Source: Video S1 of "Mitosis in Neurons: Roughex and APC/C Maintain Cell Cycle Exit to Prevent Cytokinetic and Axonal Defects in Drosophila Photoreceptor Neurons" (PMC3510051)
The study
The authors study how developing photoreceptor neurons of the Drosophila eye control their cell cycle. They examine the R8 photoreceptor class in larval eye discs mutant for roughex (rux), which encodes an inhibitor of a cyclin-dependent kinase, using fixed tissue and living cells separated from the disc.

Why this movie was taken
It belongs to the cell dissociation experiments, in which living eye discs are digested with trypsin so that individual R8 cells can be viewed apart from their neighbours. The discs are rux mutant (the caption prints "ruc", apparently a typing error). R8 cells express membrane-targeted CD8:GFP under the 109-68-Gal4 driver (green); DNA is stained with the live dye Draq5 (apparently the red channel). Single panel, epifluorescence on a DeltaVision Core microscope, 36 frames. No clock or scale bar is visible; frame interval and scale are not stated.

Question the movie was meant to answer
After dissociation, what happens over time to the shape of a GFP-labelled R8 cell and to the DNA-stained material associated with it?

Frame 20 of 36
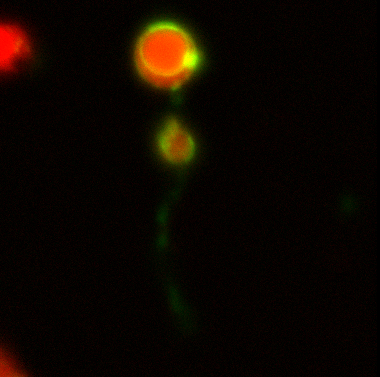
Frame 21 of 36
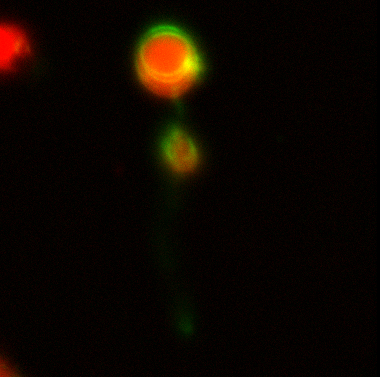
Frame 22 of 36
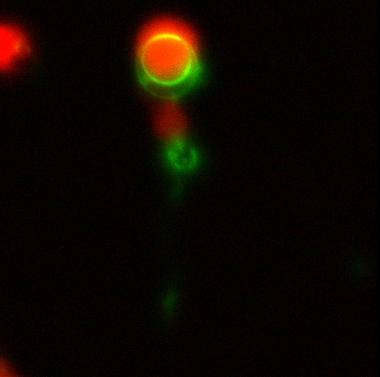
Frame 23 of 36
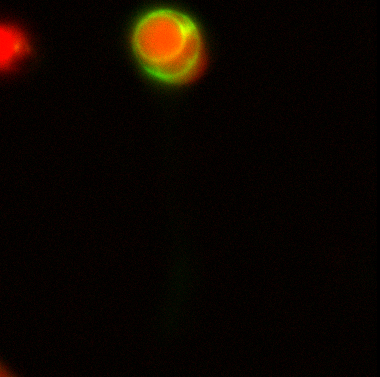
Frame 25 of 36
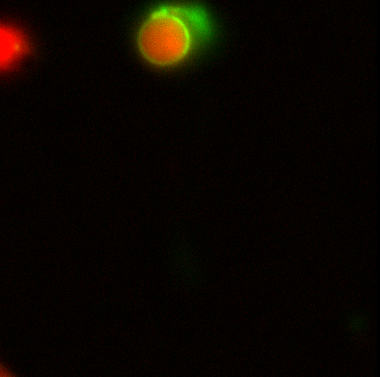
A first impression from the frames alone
The strand stays in place while the smaller body travels away from it. Frames: the strand leaves the smaller body's outer pole up to frame 22. After the body has reached the larger cell (frames 23-24), a very faint line still runs to nearly the same far end. Inference: the body slid inside or along a continuous membrane tube, as a nucleus or cytoplasmic bulge within one axon would. A separate daughter owning that strand should have pulled it inward unless it was slack or stretched. This is the best available evidence on whether this is one cell or two, but the line is close to background.

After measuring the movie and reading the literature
Axon strand briefly outlasts the collapsing nuclear body
In one dying fly photoreceptor, a small body holding DNA snaps back into the main cell, while the thin strand beyond it stays stretched out for about two frames before it shortens and fades.

This is one collapse of one cell in the paper's only movie, and the tests that would settle the mechanism, marks on the strand or a dye crossing the neck, cannot be run on it.

Developing R8 neurons in rux flies divide their nucleus but, the authors conclude, not their cell, and often send one nucleus into the axon. Here a trypsin-freed R8 cell shows a large DNA-filled body, a smaller one below it and a thin GFP strand beyond. The first reader said the strand stays put while the smaller body travels back, so the body must have moved along one continuous tube.

A line is there after the merger. It runs from the large cell through the smaller body's old place to near the old tip. With an independent blank strip as the null, it passes the 99th percentile in 18 of 21 segments in frame 23 and 17 of 20 in frame 24. My first null suggested every segment; it was too lenient, and small gaps remain possible. Frame 25 gives 10 of 17. Halo and stage motion do not explain it.

"Stays in place" fits two intervals only. Over frames 22-24 the tip moves 6 and 17 pixels while the body moves roughly 70-110. Across frames 19-26 as a whole, the strand pulls in from beyond the frame edge to row 264 and loses most of its GFP, faster than the cell does. The body first moves outward, with the large cell, before it snaps back. Part of the jump falls between the green and red exposures of frame 22.

The inference is weaker than stated. Line plus strand after the jump hold less GFP than the strand alone before it, at all four window widths. A stretched strand, or a tether drawn from the body, therefore suffices and a fixed tube is not needed. Because GFP was already falling, sliding is not disproved. Nor does the strand decide between one cell and two. The one-cell view rests on the neck seen before collapse, Figure 3G and the authors' fixed-tissue evidence.

The paper already reports that separated nuclei collapse into one round binucleate cell and concludes that they share cytoplasm. Figure 3 is its only figure of dissociated cells; S1, S2 and 6 show fixed discs. What is left is a detail: in one lysing cell, the distal strand outlasts the merger for about two frames. Its cause is untested.

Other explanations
1. Strand stretched while attached to the moving body, about 45%. For: its GFP in rows 230-350 falls x0.64 in the jump; stretching from about 146 to 257 px predicts x0.57. Against: it had been falling since frame 19, and defocus may add.
2. Tether drawn from the body's surface, about 20%. For: line on the body's path. Against: no surplus GFP appears. No direct test.
(1 and 2 are mechanisms within one cell or two.)
3. Two daughters rejoining over a bridge or fusing, about 10%. The strand does not exclude it. Against: incomplete cytokinesis in fixed tissue.
4. Noise, halo or codec residue: very unlikely for most of the line in frames 23-24; not excluded for its 3 weakest segments in each of the two frames, nor for much of frame 25.
5. Strand cut, with a small unseen gap: possible at the weak segments. A gap in frame 19 and loss of the middle by 26-27 are seen.
6. Stage drift excluded; local flow may explain the waving and the drifting blob, untested.

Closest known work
PMC3510051 (source, opened): same movie, same collapse, same one-cell conclusion; left as new is only that the distal strand outlasts the merger by about two frames, in 1 cell. PMC11790904 (opened, passages): soma translocation along a process in healthy migrating neurons; differs in direction, force and in being a living migration rather than collapse after trypsin. Abstracts or openings only, not opened: PMC11706780 (membrane mechanics and axon varicosities), PMC11900186 (bulges on retraction fibres), PMC11580022 (membrane tension in neuronal terminals). None of the search results shows a nucleus-bearing axonal swelling collapsing while the distal axon stays; the search covers titles and abstracts only.

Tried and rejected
Stage drift, whole-cell halo and codec ghost as the source of the line. My own first null, replaced by the stricter one, which lowers 'every segment' to 18 of 21 and 17 of 20. Bright beads as fiducials (rows about 325, 301, 280, 310 in frames 21-24): not monotonic and not identifiable. GFP conservation: same sign at 4 of 4 widths but inconclusive because GFP was already falling. Speed and size: no clock or scale.

